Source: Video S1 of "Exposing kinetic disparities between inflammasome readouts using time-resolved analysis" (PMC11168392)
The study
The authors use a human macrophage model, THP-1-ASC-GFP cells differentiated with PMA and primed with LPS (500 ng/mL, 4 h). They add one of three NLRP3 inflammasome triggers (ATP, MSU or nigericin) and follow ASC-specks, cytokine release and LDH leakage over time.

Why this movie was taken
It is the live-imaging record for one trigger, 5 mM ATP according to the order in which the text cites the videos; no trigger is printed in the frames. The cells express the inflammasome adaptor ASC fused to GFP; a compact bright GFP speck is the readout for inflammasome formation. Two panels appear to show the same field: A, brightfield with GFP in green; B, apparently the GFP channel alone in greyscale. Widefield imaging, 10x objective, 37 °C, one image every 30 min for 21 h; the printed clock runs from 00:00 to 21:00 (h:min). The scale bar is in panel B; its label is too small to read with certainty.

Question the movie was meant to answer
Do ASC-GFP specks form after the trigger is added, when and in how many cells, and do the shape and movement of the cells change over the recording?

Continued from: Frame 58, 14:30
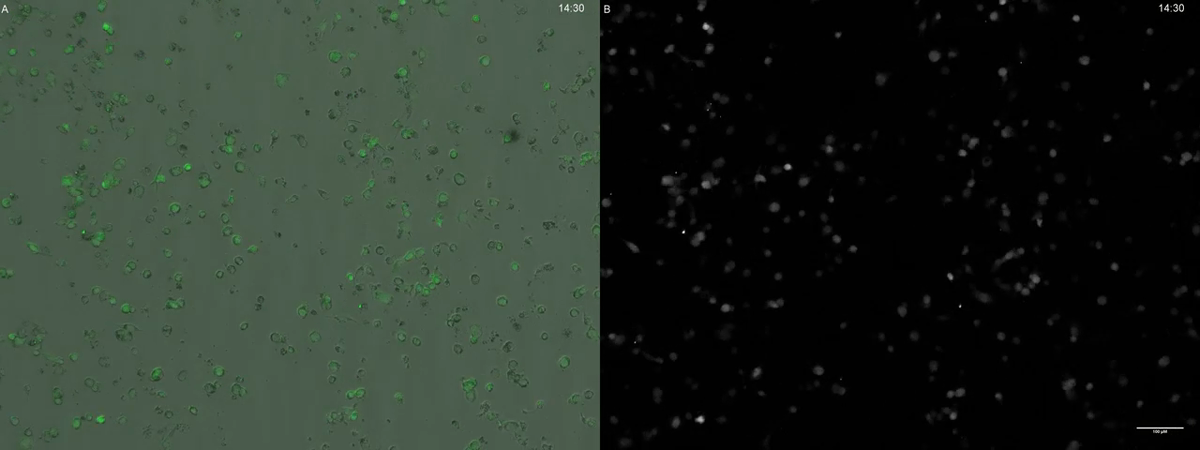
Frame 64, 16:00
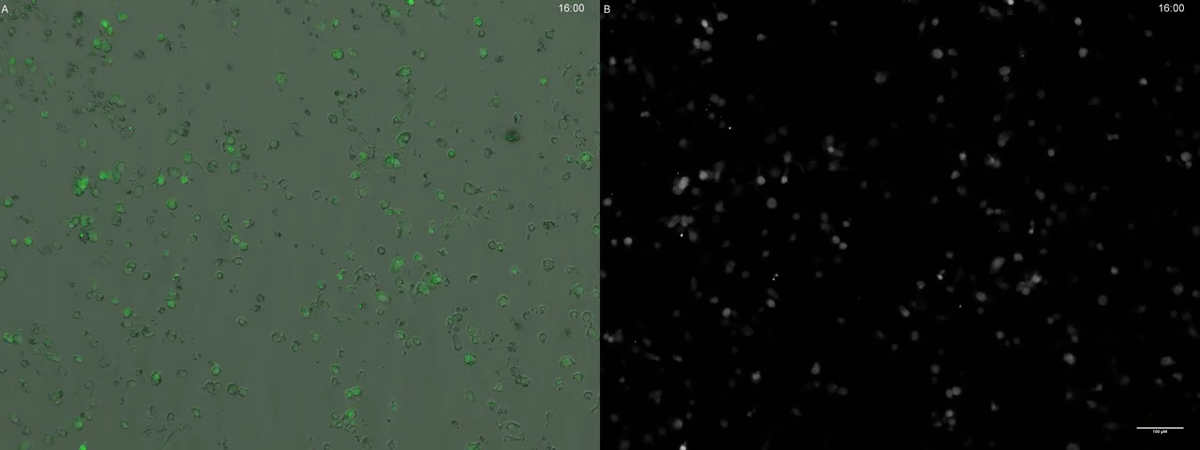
Two weakly GFP-positive macrophages have collapsed their ASC pools, bringing the conversions with a visible parent to about eighteen and extending the response to 16 hours. In the upper left, one cell holds its place with faint diffuse ASC through 15:30; at 16:00 a single focus replaces it among small scraps of cell body. In the left-centre, another dim cell is replaced over the same half hour by two close foci. One cell usually forms one speck, so the pair could be a fragmented speck, an overlapping unseen cell or independent nucleation. The two sites are well apart, so their coincidence need not mean signalling between them.

At the upper right, the drifting 09:00 speck reaches the spread macrophage by 15:00 and lies within its outline at 15:30 and 16:00. That fits attachment or engulfment, though a widefield image cannot tell inside from on top; the cell's own ASC stays diffuse. In the left-hand group, live cells crowd around the 12:00 speck yet also keep diffuse ASC.

The bright lower-left macrophage crawls to the field's lower edge with its GFP diffuse, further favouring rounding over activation. The central 10:30 speck fades further. Most other macrophages keep diffuse ASC and reshape, several trailing thin processes.

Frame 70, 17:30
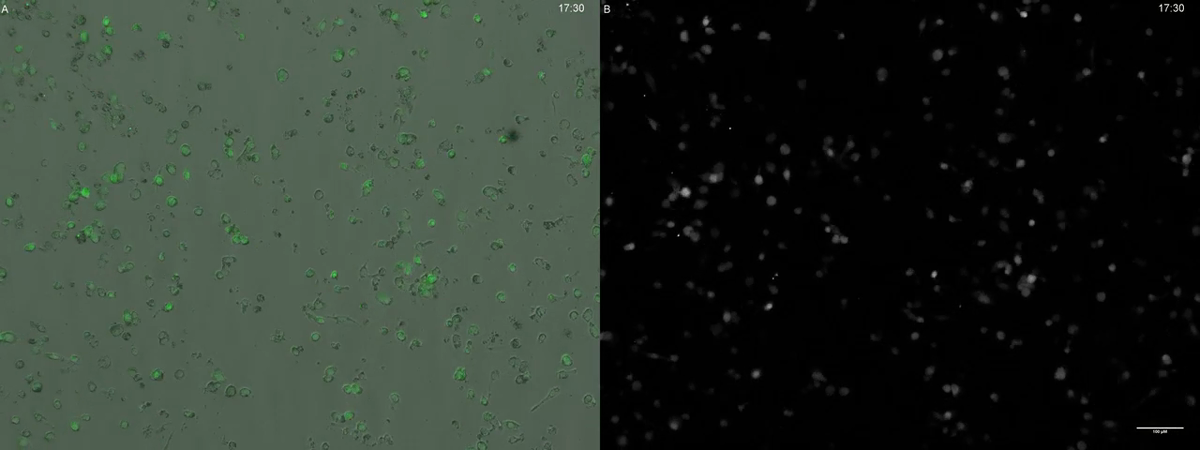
Inflammasome assembly is slow between 16:00 and 17:30, with one new conversion, about the nineteenth. Near the upper-left edge, a small, very dim cell visible through 17:00 is replaced at 17:30 by a sharp focus beside dark cell scraps. Its GFP is weak before and after, so this is another low expressor whose whole visible pool has condensed. The upper-left focus and the left-centre pair from 16:00 persist, the pair keeping its spacing with no diffuse GFP returning around it. That fits stable ASC assemblies, perhaps anchored in the same cell remnant, but does not show whether they came from one cell or two.

The 12:00 speck drifts slightly while live macrophages reshuffle beside it, still with diffuse ASC after 5.5 hours. The 09:00 speck stays within the outline of the upper-right macrophage, dimmer, without that cell's ASC collapsing. The central 10:30 speck is fading out.

Motility dominates. Near the centre, several cells line up in a chain by 16:30 and regroup by 17:00, while another draws out a long process and shortens it, probably by rear retraction. Two macrophages look compact and bright at 17:30; rounding is likely, but the central cell looked similar before converting. The bright lower-left cell appears to have left the field.

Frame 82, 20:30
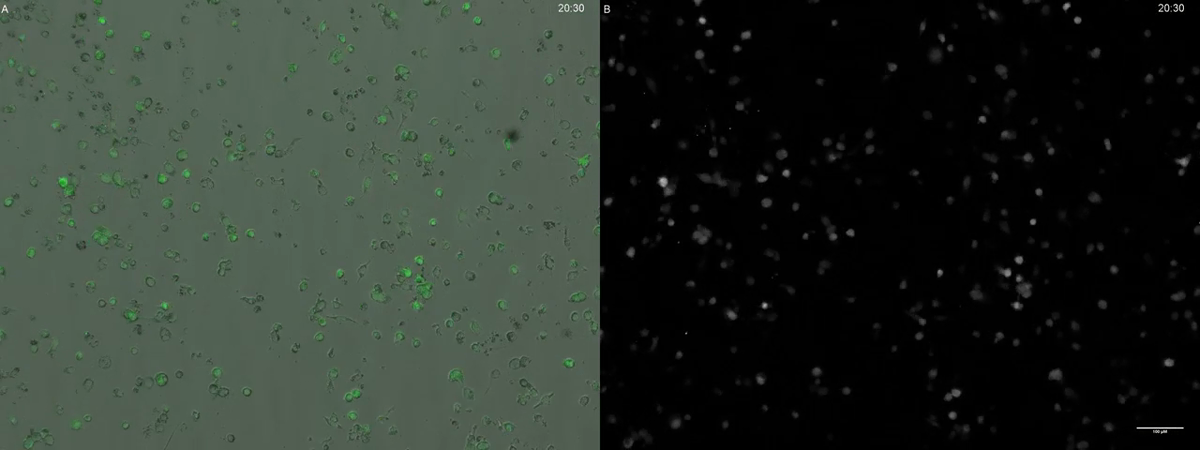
Inflammasome assembly stays slow but has not stopped. In the lower left, an isolated, very dim macrophage that sat still from 17:30 to 18:30 becomes a single sharp focus at 19:00, with its round body still visible in brightfield; the focus stays bright to 20:30. This is about the twentieth conversion. A fainter point at 19:30, near the upper-left focus, lies on a cell that has broken into small pieces and had barely detectable GFP, so it is only a candidate. At 20:30 two tiny points show around another fragmenting upper-left cell.

Older specks slowly fade. The 16:00 upper-left focus, the left-centre pair and the 12:00 speck in the left-hand group all dim yet remain near their original sites, while nearby live macrophages keep visible diffuse ASC. A uniform loss of focus is therefore less likely. Bleaching in remnants that no longer make ASC-GFP, or slow disassembly, probably contributes.

The two compact macrophages from 17:30 show no lasting collapse to a speck, so rounding now looks likelier. In the left-hand group, bright cells stack together by 18:30 and partly separate at 20:00, as expected from overlap. A neighbour that is round at 18:00 flattens and dims as its ASC is probably spread through a thinner cell.

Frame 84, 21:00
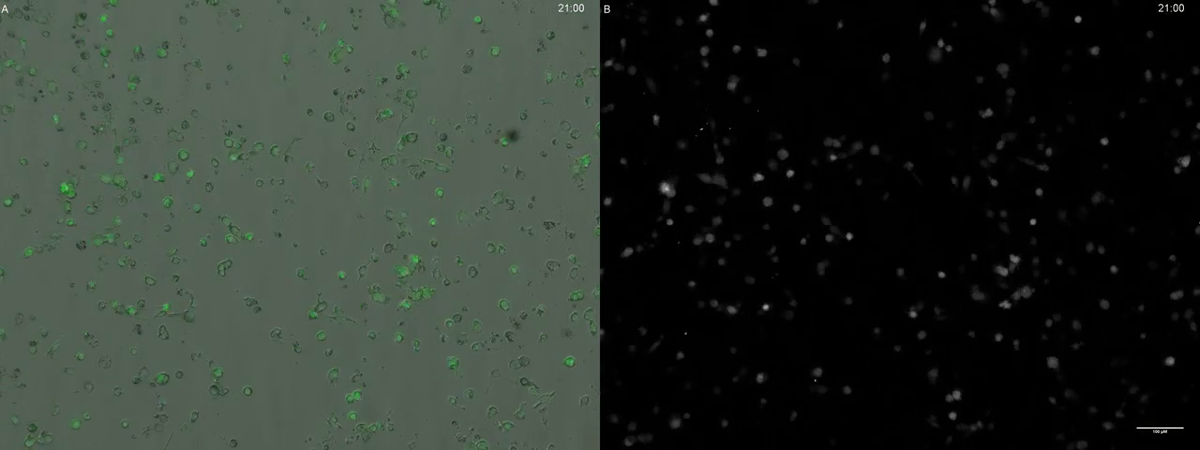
The recording ends with one more likely conversion and most GFP-positive macrophages still holding ASC diffuse. In the lower left, a small dim cell wedged between a bright macrophage and a pale one kept its diffuse GFP through 20:30; at 21:00 a single sharp focus replaces it while the bright neighbour is unchanged. No later frame can show whether it lasts. In the upper left, a cell already in pieces gains a brighter, elongated focus between smaller points, which could be ASC specks or apoptotic fragments.

Elsewhere the macrophages go on crawling. In the right-hand cluster, compact cells stretch and regroup, and toward the upper right one short-tailed cell draws out a long process. Another, nearer the centre, trails a thin fibre, probably as its rear retracts. These shape changes leave ASC dispersed, so they report cytoskeletal activity rather than NLRP3 activation.

Over 21 hours I count about twenty conversions with a visible parent, from 01:30 to 21:00, roughly eight of them in the first five hours. That is a minimum, since low expressors and lost specks escape counting. The response looks all-or-none per cell but staggered, probably reflecting differing thresholds; without an untriggered control, some late specks could be spontaneous.

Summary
LPS-primed THP-1 macrophages hold ASC dispersed until NLRP3 is engaged. In other work, ATP opens P2X7, potassium leaves the cell, NLRP3 oligomerises and ASC polymerises into one speck that activates caspase-1, leading to IL-1β maturation and often pyroptosis.

Here, two sharp points are already present at 00:00. The first macrophage seen to convert does so by 01:30, when its diffuse ASC-GFP is replaced by one focus on a shrunken body. About twenty cells follow this course by 21:00, roughly eight of them in the first five hours and the rest spread over the next sixteen. Each change is complete within one or two 30-min intervals, in bright and very dim cells alike, while touching neighbours often stay diffuse. Each cell thus seems to respond all-or-none on its own schedule, probably because sensor levels or thresholds differ. Specks then drift, fade or disappear over hours. Most GFP-positive macrophages keep ASC diffuse to the end while crawling, stretching and rounding, so shape change alone does not report inflammasome activation.

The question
Largely answered for this field. Specks form from 01:30, one cell at a time, without a synchronous wave; no more than about twenty are visible at once. About 190 GFP-positive bodies can be detected at the end, so roughly one in ten converts. That is approximate: cells enter and leave, dim cells are missed, and some foci lie in fragmenting cells. The companion recordings show what a stronger response looks like. In the one without crystals (probably nigericin), foci rise from about 10 to over 300 in the first hour and the diffuse pool empties; in the one with needle crystals (probably MSU), they climb to nearly 200 by about five hours. ATP is left for this movie by elimination. A sparser ATP response agrees with later work on these cells, which found fewer specks with ATP than with nigericin and suggests that ATP-driven potassium efflux lasts only minutes (PMC13139490). Shape and movement change from about 01:00, with tails, regrouping and reversible rounding continuing to 21:00. None of the three movies is an untriggered control, so late specks and motility cannot be firmly attributed to the trigger.

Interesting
Contact with a speck did not spread activation. The 09:00 speck drifted onto an upper-right macrophage by 15:30 and stayed within its outline to about 18:30 while that cell's ASC remained diffuse. The 05:00 speck rode on another diffuse macrophage from 07:00 and vanished by 09:00, the cell surviving. Macrophages may engulf and degrade specks without letting them reach the cytosol, although seeding by engulfed specks is known (PMC9174887). Moderately sure of the contact, unsure of uptake; test with confocal stacks, a lysosome marker and a caspase-1 probe.

The brightest cell on the right enlarged by about a third from 01:30 to 03:00 with its total GFP nearly constant, then lost it all by 03:30 without a visible speck. Speck-independent lysis is likely, but a speck out of focus could be missed. Moderate to low confidence; test with a membrane-impermeant DNA dye, faster z-stacks, and NLRP3 or gasdermin D knockouts.

Clearly GFP-positive cells increase steadily, about fourfold above a fixed brightness by 14:30. The reporter in this line is driven by an NF-κB promoter (PMC13139490), so continued LPS signalling could raise ASC-GFP and perhaps lower later thresholds. Incoming cells or an early focus change could contribute. Moderate confidence; test with calibrated per-cell intensity, ASC blots and LPS-only controls.

